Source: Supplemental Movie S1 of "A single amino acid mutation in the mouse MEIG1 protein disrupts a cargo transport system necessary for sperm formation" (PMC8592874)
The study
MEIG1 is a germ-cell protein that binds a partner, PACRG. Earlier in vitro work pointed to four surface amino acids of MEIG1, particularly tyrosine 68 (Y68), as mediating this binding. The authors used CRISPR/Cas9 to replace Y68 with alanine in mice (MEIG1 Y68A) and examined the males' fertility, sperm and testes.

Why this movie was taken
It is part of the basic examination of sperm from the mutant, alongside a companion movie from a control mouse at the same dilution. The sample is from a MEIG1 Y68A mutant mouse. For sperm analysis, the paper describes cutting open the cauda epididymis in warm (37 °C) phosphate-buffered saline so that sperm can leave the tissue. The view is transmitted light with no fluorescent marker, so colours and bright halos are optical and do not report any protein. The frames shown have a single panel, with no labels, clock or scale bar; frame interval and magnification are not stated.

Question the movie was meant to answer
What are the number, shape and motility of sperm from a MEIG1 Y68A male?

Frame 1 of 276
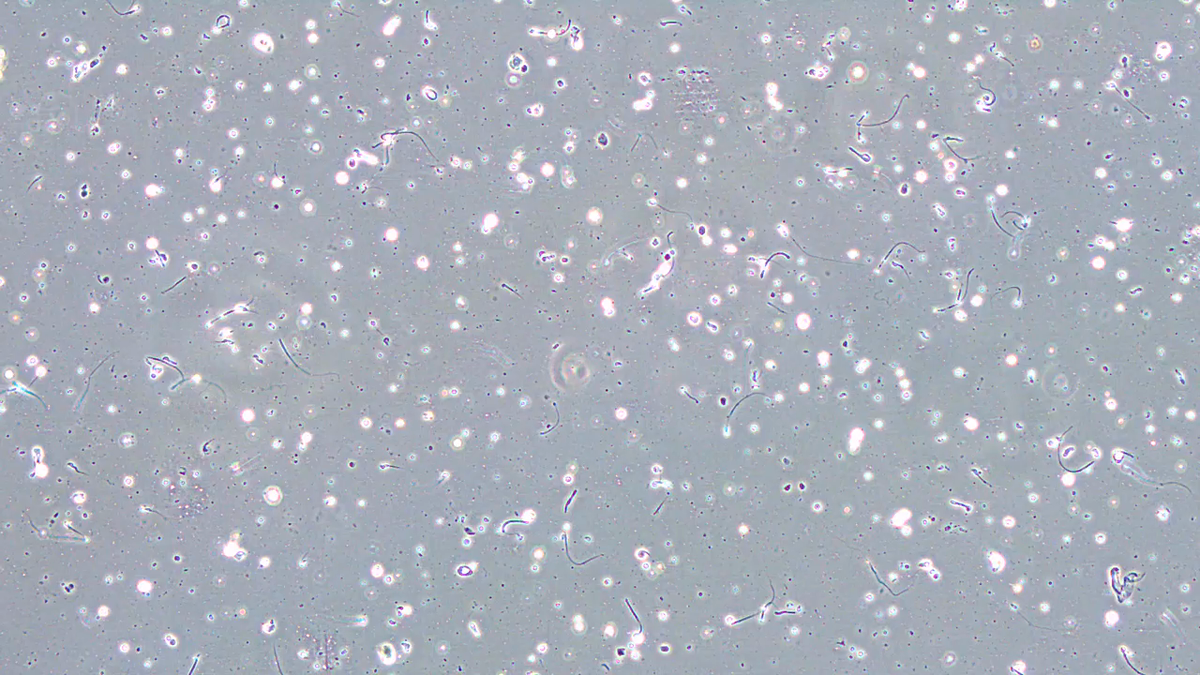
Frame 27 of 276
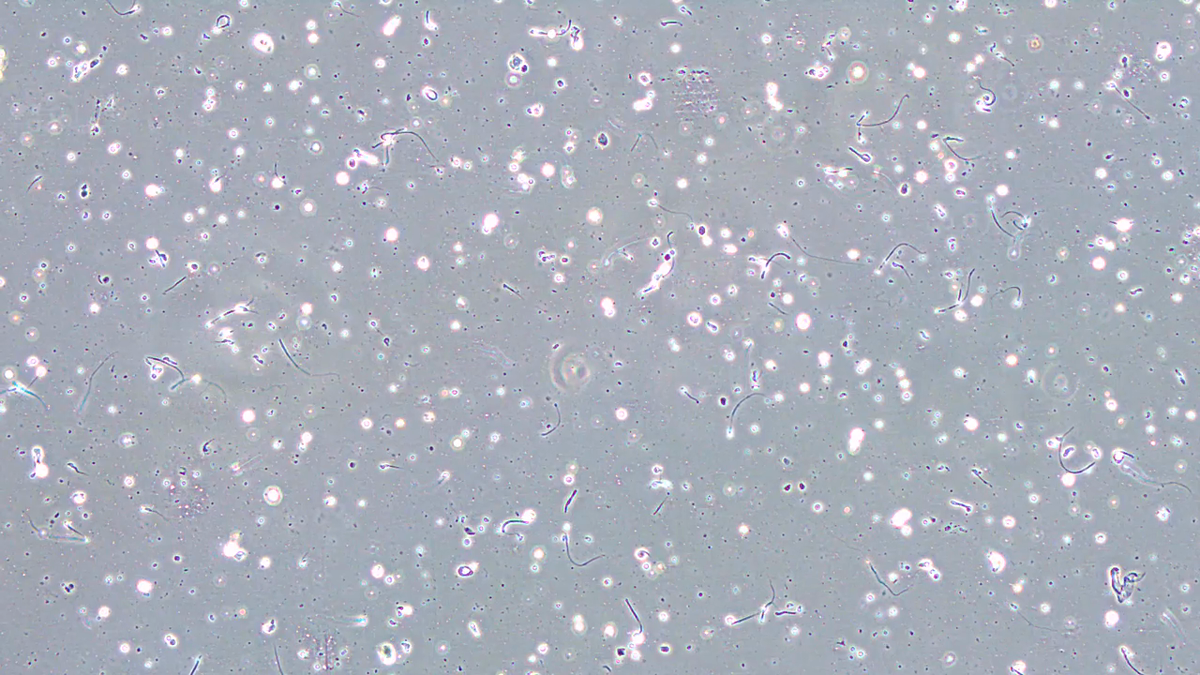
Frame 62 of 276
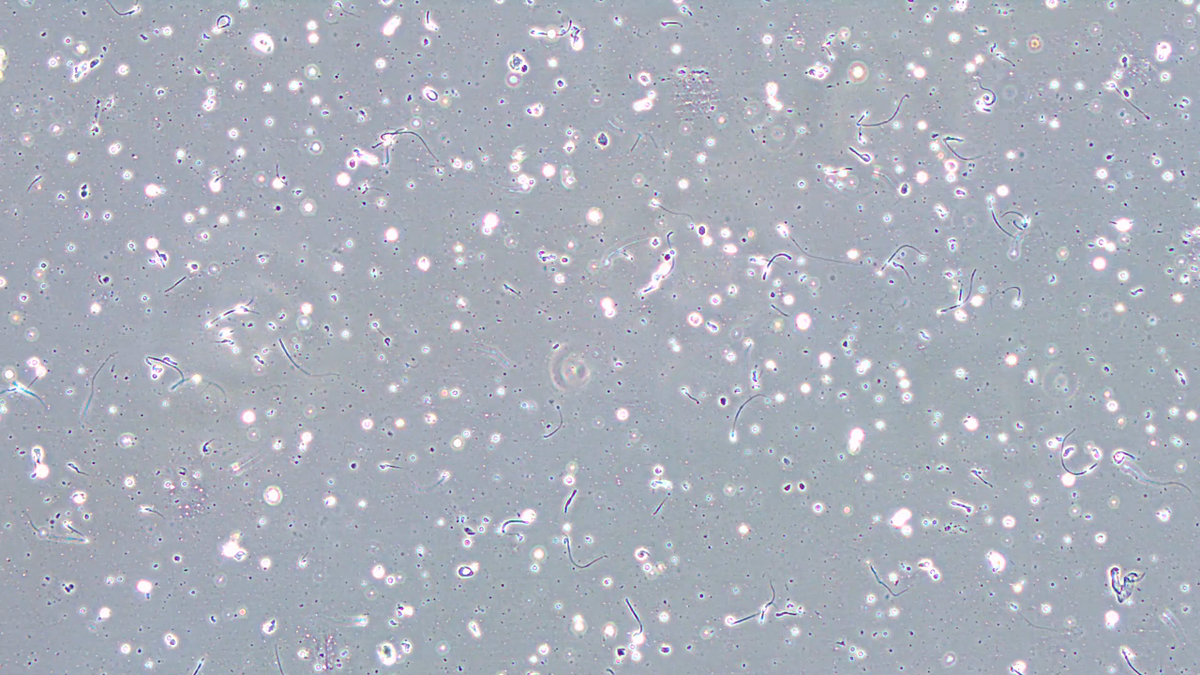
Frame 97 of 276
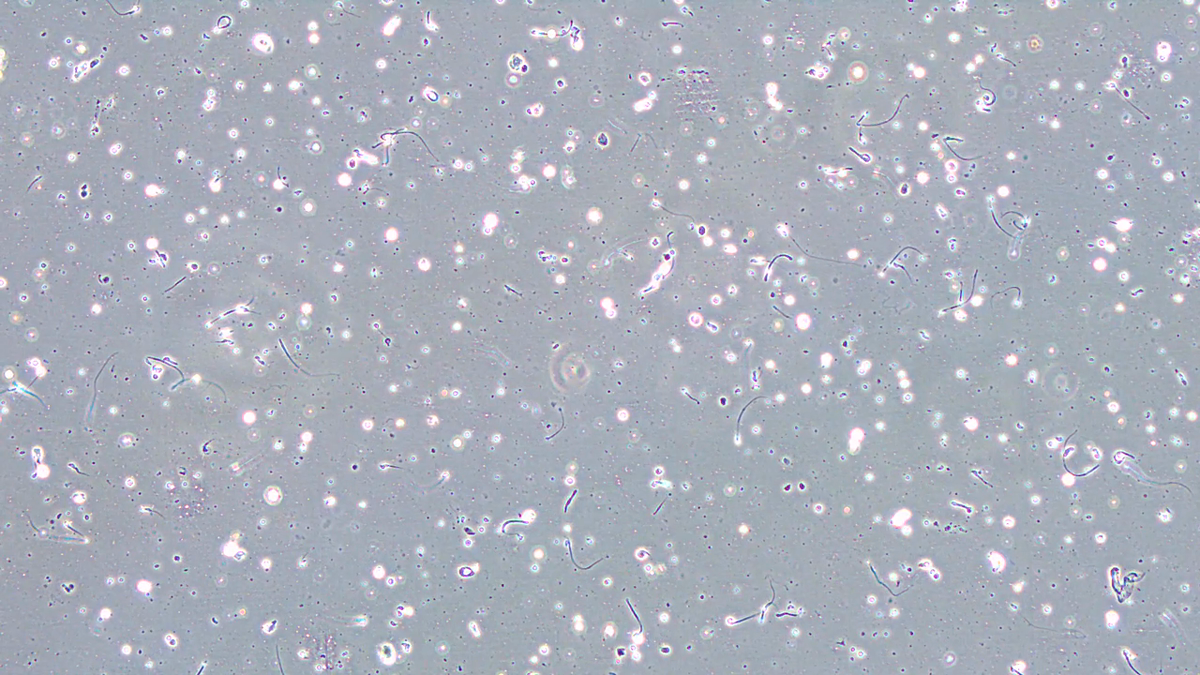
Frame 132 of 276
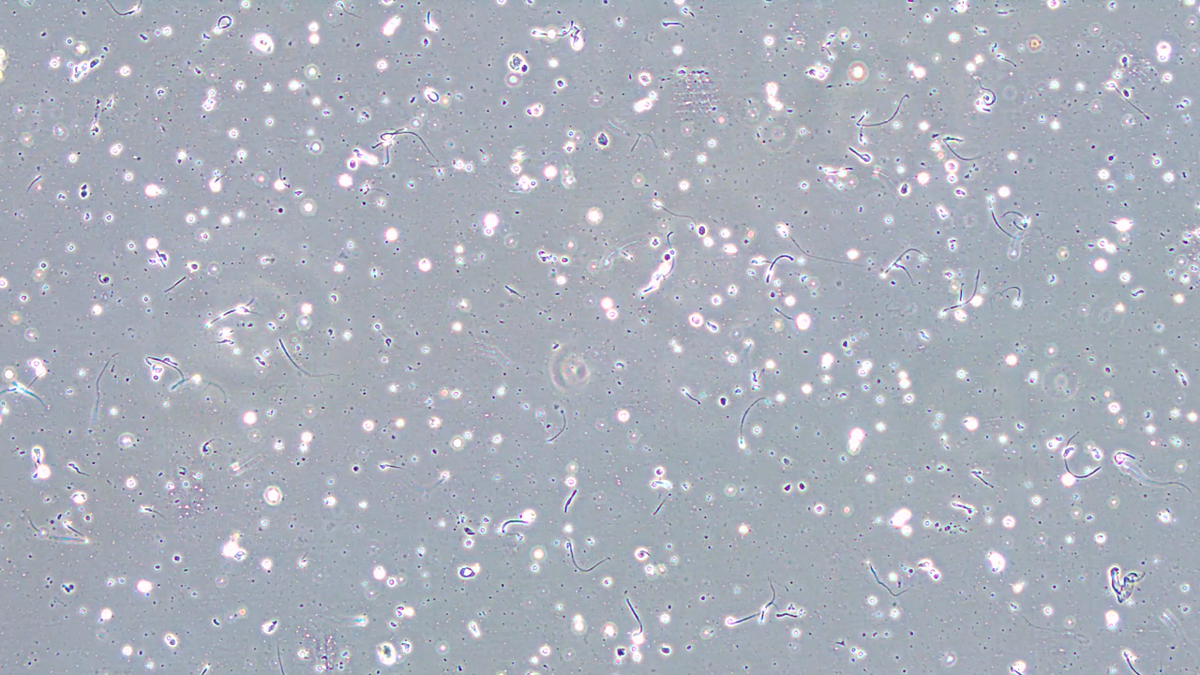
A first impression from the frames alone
A loose headless rod drifts onto a fixed round body and ends up looking like a round-headed, short-tailed sperm. Seen: in the first frames the rod is separated from the large round body by a clear gap. The rod drifts with the flow while the body stays fixed. The gap closes by roughly frames 118-142, and the rod then appears to abut the body to the end. A late still would be scored as a sperm with a rounded bright head. The notes treat rounded bright ends as retained cytoplasm or misshapen heads, but this case shows that at least one such shape arises by contact or overlap in the dish. That the rod barely moves on after meeting the body suggests sticking (inference). If common, this would inflate counts of abnormal heads and hide how many tails are truly headless.

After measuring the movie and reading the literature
Drifting rod slides behind a bright round body
In one pair in one movie, a short loose rod drifts until one end is hidden by the glare of a fixed round body, so that a late still looks like a round-headed, short-tailed sperm; the rod does not slow down, so it has not stuck.

The limit comes first: there is no focus series and the rod has not come out the other side when the movie ends, so touching cannot be fully separated from overlap. This is one pair in one movie.

Males with this mutation release few, short-tailed, immotile sperm among many bright round bodies. The first reader saw one loose rod begin apart from a round body and end looking like its tail. That sequence is real. In frame 1 the rod, about 20 px long, is about 11 px from the body with background between them. The body stays put while the rod drifts to the lower right and visually meets the bright rim at about frames 130-165.

The claim that the rod then barely moves is wrong. Its exposed trailing tip moves at about 7.5 px per 100 frames before and about 8 after; a second method gives 8.2 and 7.9. A synthetic stop read as zero with the same tracker, and free tracers show that the flow did not change enough to hide a stop (post/pre ratio 1.10 and 0.96). Meanwhile the visible rod shortens from about 20 to 11 px, its leading end vanishing at the disc edge. The cut-off end always lies at the rim, which explains why stills suggest it is held there.

Two measurements lean the other way. The rod's heading turns from 39 to 47-50 degrees around the meeting, and speed dips slightly, within error, in frames 118-142. An early windowed fit also showed pauses, traced to tracking swaps. I therefore put overlap at about 75% and sliding contact at about 20%; sticking is about 3%. The planes, the identity of the body and the absence of a head are inferred.

How often this happens is untested. Bright bodies plus a 3-px margin cover about 7% of the field, but no survey of composites was made; of three other places looked at, one rod and body hold together. The paper's counts and morphology are described as made on fixed sperm, Fig 2 has no round-head class, and Fig 3B already labels residual bodies and droplets in the mutant cauda, so its conclusions are not touched by this case. That overlapping objects at different heights can look like one irregular sperm is already in print (PMC12912684). This is an ordinary optical coincidence. A focus series, or a longer recording showing whether the rod emerges, would settle it.

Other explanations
1) Contact with sliding, no adhesion (about 20%): predicts deflection or brief slowing at the meeting. For: heading 39 to 47-50 degrees, small dip. Against: fixed body, same speed afterward, orientation within its earlier range. Not excluded.
2) Sticking (about 3%): predicts a stop. Contradicted by checks. Adhesion after the movie ends is untestable.
3) One sperm with an invisible thin link from frame 1 (about 1%): background-level gap that closes, then the rod shortens while the body is fixed.
4) Stage drift or encoding artefact (<1%): many fixed objects in the same crop move <0.5 px.

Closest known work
Nearest: PMC12912684 (opened). It states that sperm in phase-contrast videos can overlap as they swim above or below each other and appear as one or more sperm of irregular shape, and that debris and halos mislead detection. Same error; here the objects are an immotile rod and a round body, in one mutant sample. Nothing new in principle is left, only this example.
PMC5979577 Spag17 knockout (opened): mutant cauda with debris and few, immotile, abnormal sperm, figure labels including residual bodies and round cells; no overlap analysis in passages read.
PMC4352978 MEIG1/PACRG (opened), PMC11418809 (opened), PMC12670483 (opened): passages returned had nothing on this.
PMC6776547 Odf2 headless tails (abstract only).

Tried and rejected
Sticking: tested by speed before and after, synthetic stop and flow control; rejected. Of 116 moving dark specks 4, and of 55 moving bright objects 2, fell below 25% of their earlier speed; these were not inspected, so some loose objects in this dish may stick, and the rejection applies to this rod only. Other rod-plus-body composites looked at (3 places, chosen by eye): (640,640) holds together, (730,622) the body shifts relative to the rod tip, (760,430) a drifting sperm comes alongside a body. These are not a survey and give no frequency. Rod signal inside the disc could not be read because it is near saturation. The distal-end track after the meeting slows to 0.8+-1.2 because it is cut off by the halo; this is what makes the rod look stopped.

